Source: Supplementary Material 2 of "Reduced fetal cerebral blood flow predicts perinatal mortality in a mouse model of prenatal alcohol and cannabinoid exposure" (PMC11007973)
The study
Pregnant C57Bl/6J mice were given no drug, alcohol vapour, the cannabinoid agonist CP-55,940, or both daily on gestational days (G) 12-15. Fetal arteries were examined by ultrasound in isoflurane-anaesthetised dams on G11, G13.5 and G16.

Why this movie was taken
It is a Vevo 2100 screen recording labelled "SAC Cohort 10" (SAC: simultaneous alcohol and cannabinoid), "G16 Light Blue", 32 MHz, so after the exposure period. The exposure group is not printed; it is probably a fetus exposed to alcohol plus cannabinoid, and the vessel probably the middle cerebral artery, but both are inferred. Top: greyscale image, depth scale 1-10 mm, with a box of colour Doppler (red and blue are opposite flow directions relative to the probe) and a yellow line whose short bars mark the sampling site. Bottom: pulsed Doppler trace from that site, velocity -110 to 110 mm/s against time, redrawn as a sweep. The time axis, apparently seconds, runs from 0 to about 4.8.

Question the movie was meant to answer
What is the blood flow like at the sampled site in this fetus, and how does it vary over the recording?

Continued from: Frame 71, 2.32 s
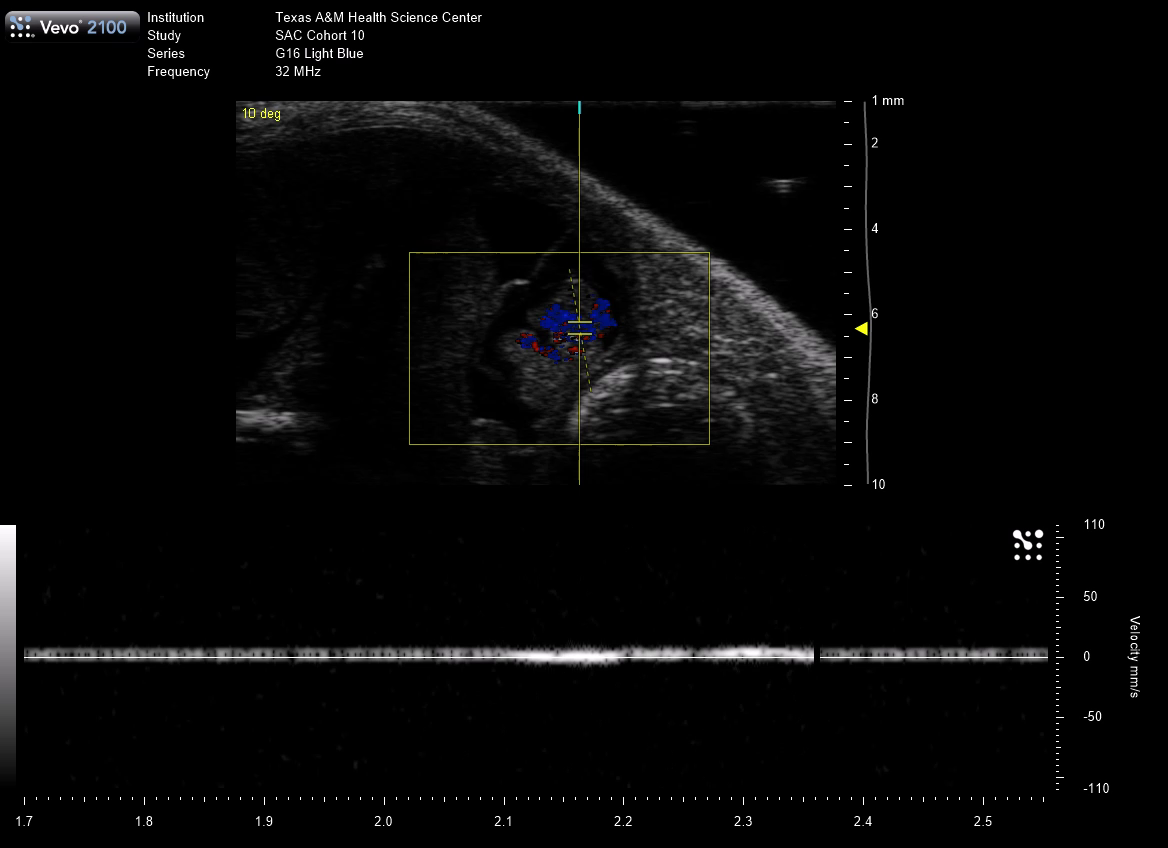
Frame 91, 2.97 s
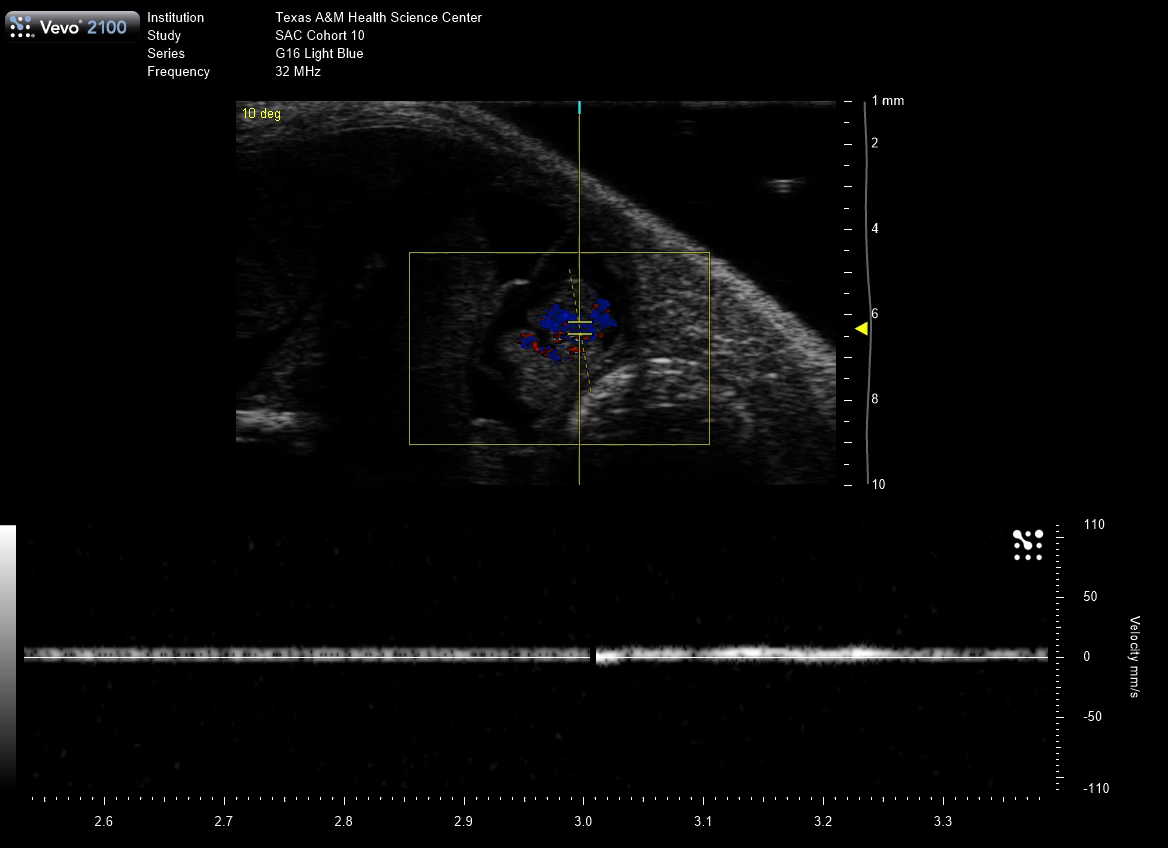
The tissue at the sampled site completes its second slow movement and comes to rest, following much the same course as the first time, which further supports a recurring, probably respiratory motion of the dam. The positive-side signal that peaked near 2.31 s strengthens again around 2.4 s, fades by about 2.45-2.5 s, and is followed by a narrow, steady band under about 10 mm/s up to 3.01 s; the brighter stretch beyond that is left over from the previous sweep. The first movement also stayed strong for about 0.1 s after its peak and then quietened, so the repeat now extends to the settling phase, as if the uterus were displaced and then returned.

Fetal breathing remains possible, and the next pair would still be due near 4.05 s. Blood delivers no systolic jet, although a typical fetal heart would have beaten seven to twelve times; a missed stream and absent or very weak arterial flow remain equally open.

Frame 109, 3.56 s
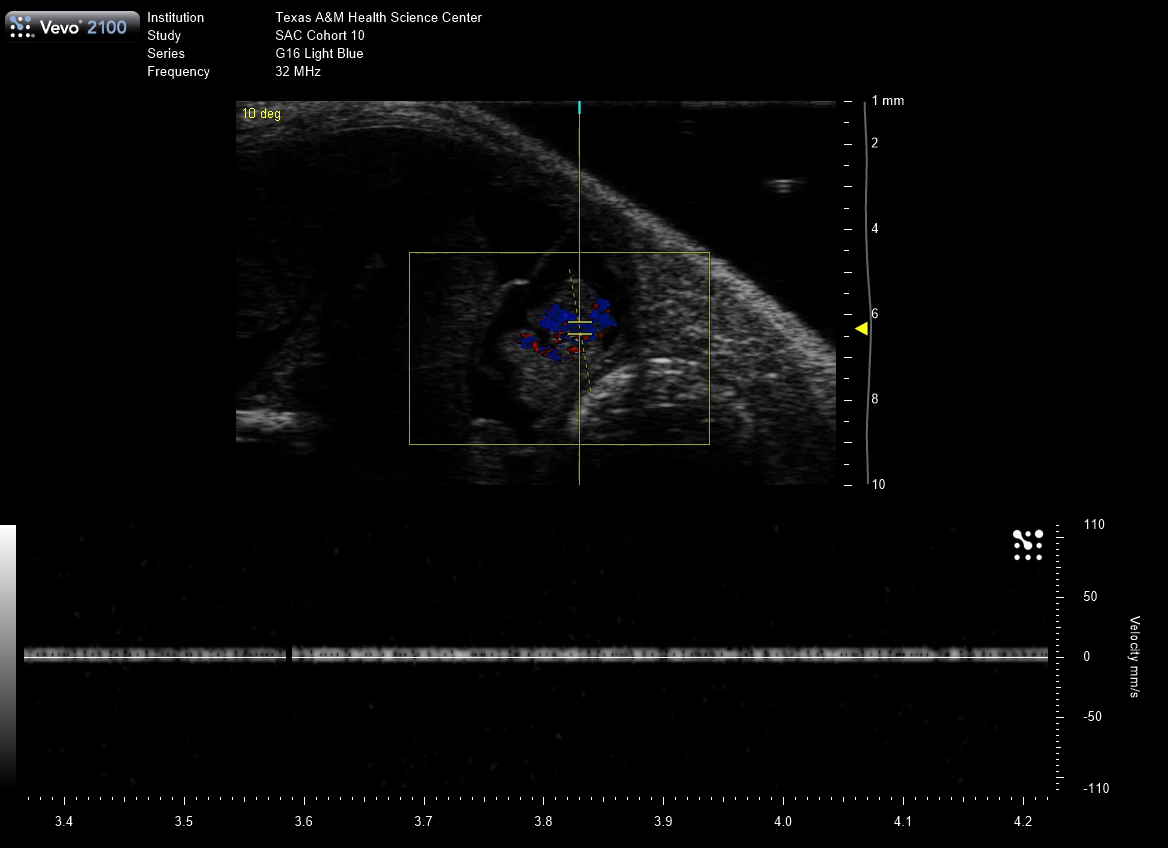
The tissue at the sampled site stays at rest, and the fetus still sends no detectable arterial pulse through it. From 3.01 to about 3.59 s the signal remains a narrow, steady band just above zero, under about 10 mm/s; the trace beyond that is left over from the previous sweep. The quiet after the second pair of movements now exceeds 1 s. The first pause lasted about 1.6 s, so this still fits slow maternal breathing but does not yet test it, because a third pair is not due until near 4.05 s.

A typical fetal heart would have beaten about nine to fourteen times since the start. The held Doppler patches do not settle whether blood was moving here. In a separate live recording of this tissue similar patches persist through the pauses between movements and show no detectable beat, whereas vessels in another conceptus of this study pulse clearly. Noise or slow non-pulsatile flow would fit that better than an artery that has drifted off the beam, although weak flow or circulatory failure remains possible.

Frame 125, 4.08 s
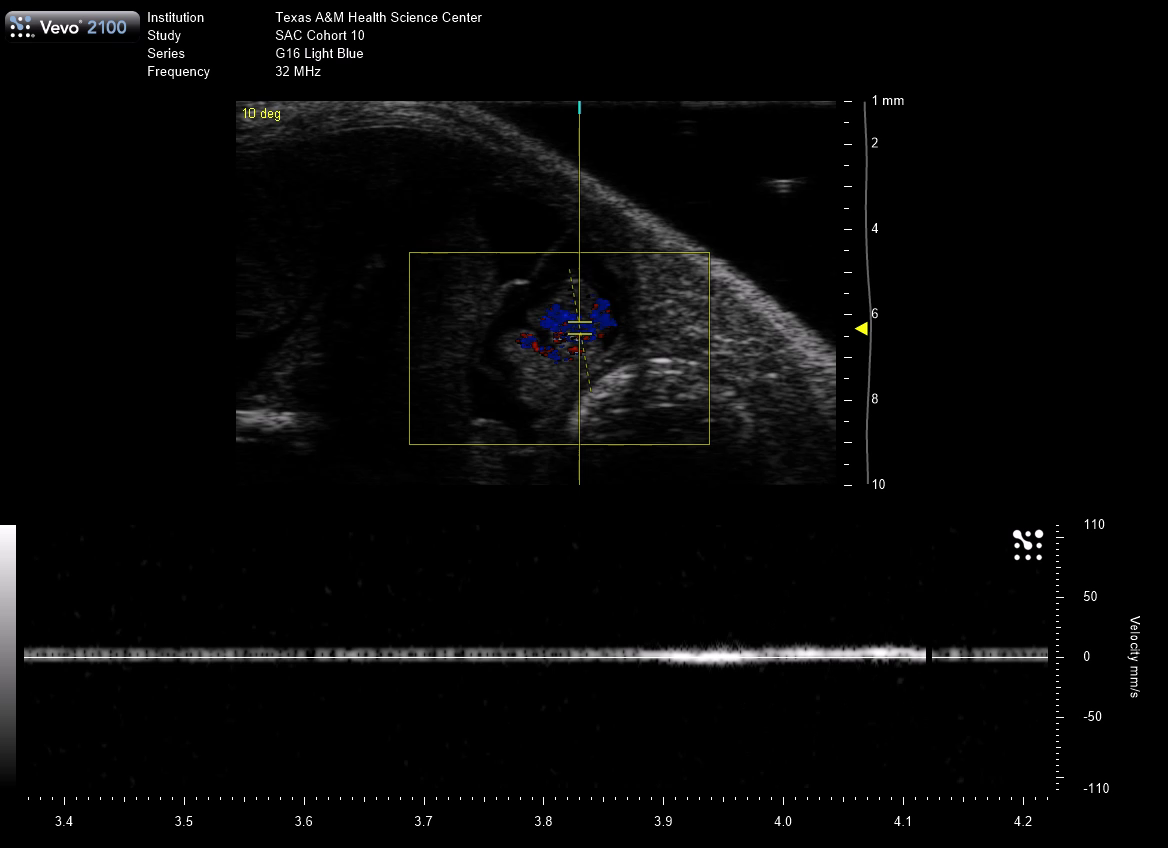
The tissue at the sampled site begins a third pair of slow movements, the repeat that the maternal-breathing explanation needed. After a quiet stretch, the signal brightens from about 3.89 s and straddles zero, strongest near 3.95 s. It then shifts to the positive side from about 4.0 s and is strong again near 4.1 s, all within about 10 mm/s. The order, directions and 0.15 s spacing match both earlier pairs, but this one started about 0.15 s before the time I predicted.

The two intervals, about 1.95 and 1.8 s, give roughly 31-33 cycles per minute with slight variability. That suits slow breathing in a deeply anaesthetised dam, her diaphragm probably displacing the uterus. Fetal breathing is less likely, being typically more episodic, but no maternal respiratory trace is shown to settle it.

Blood still produces no systolic jet, although a typical fetal heart would have beaten about ten to sixteen times, so arterial flow remains unmeasured.

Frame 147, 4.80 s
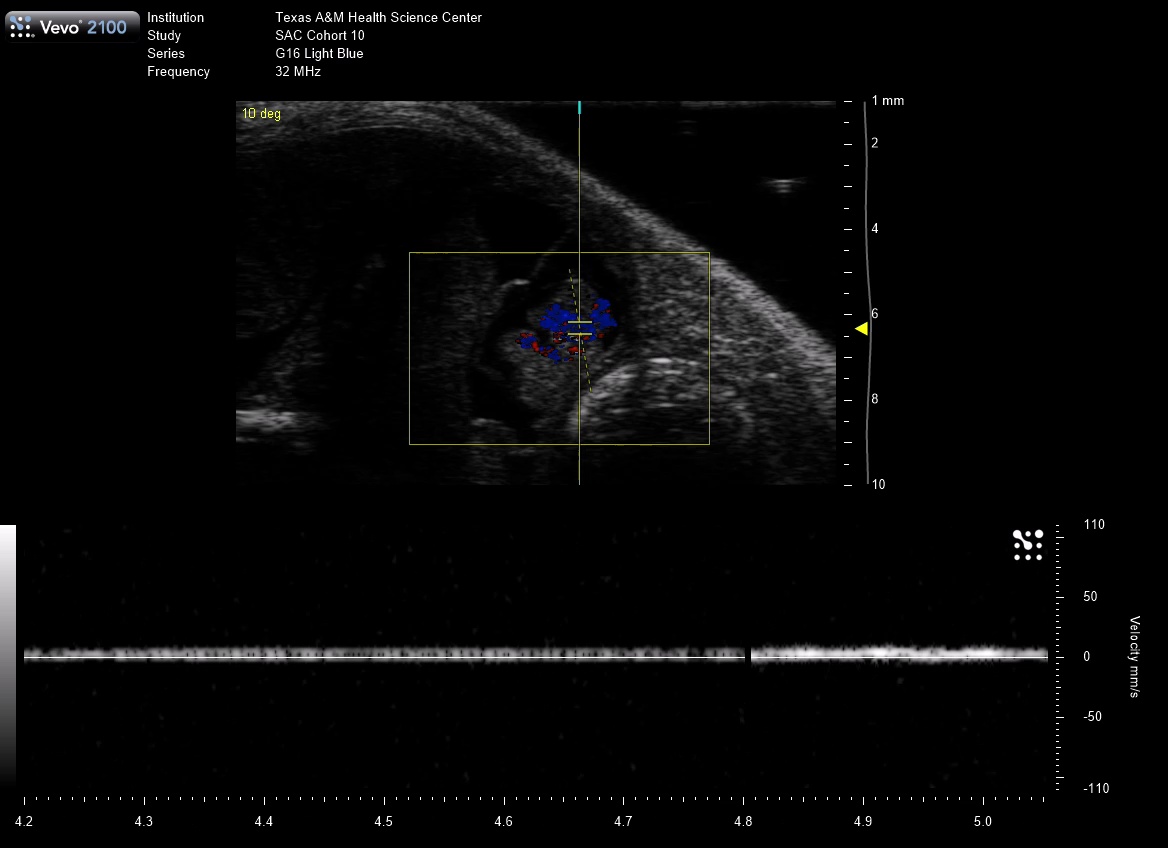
The sampled tissue comes back to rest after the third movement, and the fetus sends no detectable arterial pulse through the site before the recording ends. The positive-side signal strengthens once more near 4.17 s, fades by about 4.2 s, then stays a narrow, steady band under about 10 mm/s to 4.80 s; the brighter stretch beyond is left over from the previous sweep. This settling repeats the earlier course, so slow maternal breathing remains the best explanation. The next pair, due near 5.7-5.9 s, falls outside the recording.

A typical fetal heart would have beaten about 12-19 times, and slowing alone would require a rate below about 13 per minute. In another G16 recording of this study, labelled MCA, pulses of about 100 mm/s return every 0.41-0.44 s, so a normal pulse would have stood far clear of this band. A missed or nearly perpendicular stream would explain the silence, but so would very weak or arrested flow, since a dam's breathing also moves a fetus without circulation. Only repeat sampling or a view of the heart could decide, and no drug effect follows from this trace alone.

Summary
In a living mouse fetus, each ventricular beat should send a systolic pulse into the cerebral arteries, and downstream resistance largely sets how much flow persists in diastole. Here, a small piece of tissue, probably part of a conceptus but not identifiable as a head, delivered no detectable arterial pulse to the sampled site in 4.8 s, although a typical fetal heart would have beaten about 12-19 times. The signal stayed within roughly 10 mm/s of zero, mostly as a narrow band, which fits nearly still tissue or clutter, perhaps with slow non-pulsatile flow. By contrast, another G16 recording from this study, labelled MCA, shows pulses of about 100 mm/s every 0.41-0.44 s.

Three times, paired slow movements disturbed the tissue: about 0.15-0.5 s, 2.1-2.5 s and 3.89-4.2 s. Each began with motion straddling zero, followed about 0.15 s later by mainly positive motion, then rest. The recurrence, about 31-33 per minute, probably reflects the anaesthetised dam's diaphragm displacing the uterus. A separate live recording of the same tissue supports this: the sac and neighbouring maternal tissue shift together by about 1 mm at regular intervals, then return. Her breathing can move a fetus whether or not that fetus has a circulation. The Doppler patches never changed, so they are probably a held image.

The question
The movie answers this partly. It shows no measurable pulsatile flow at this site: no systolic peak appears at 0.52, 1.73, 2.97 or 4.80 s, nor in the stretches between. The only variation is the slow paired movement (first pair complete at 0.52 s), interpreted as maternal breathing. Systolic velocity, diastolic flow, resistance and fetal heart rate therefore cannot be measured.

The movie cannot show whether flow was absent, too weak to register or missed by the sample volume, and the held patches do not show current perfusion. Vessel and exposure group are inferred; one conceptus, compared with another whose group is also unprinted, supports no conclusion about drug effects.

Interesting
The conceptus itself may be failing. The tissue measures about 2.7 by 3.5 mm, against a normal biparietal diameter near 6.4 mm at E16.5 in CD-1 mice (PMC2527569), and shows no pulse. In earlier mouse pregnancies, resorbing embryos were first growth-retarded, then bradycardic, then without heartbeat (PMC4037759). An off-centre cut through a healthy fetus could look similar, so confidence is low; a full sweep for size, M-mode of the heart and umbilical Doppler would decide.

The dam may be breathing only 31-33 times per minute, below the 40-45 used to define deep isoflurane anaesthesia in one mouse study (PMC10769950). Another dam in this study reads 34 on her monitor while a fetal artery in her uterus still pulses, so slow breathing may belong to the procedure and need not abolish fetal flow. Respiratory depression could still alter fetal oxygenation and cerebral flow. Confidence is moderate for a breathing rhythm, low for its consequences; maternal respiration and blood gases compared across groups would test this.

The Doppler patches may not be arterial flow. In the live recording of this tissue they persist through the pauses between breaths, so breathing motion alone does not make them, yet their main colour area varies only about 9% and shows no beat, against about 76% with a clear beat in the other conceptus. Colour noise or slow non-pulsatile flow would fit. Confidence is moderate that they do not pulse, low for the cause; lowering colour gain and sampling several patches with a lower velocity scale would separate the two.

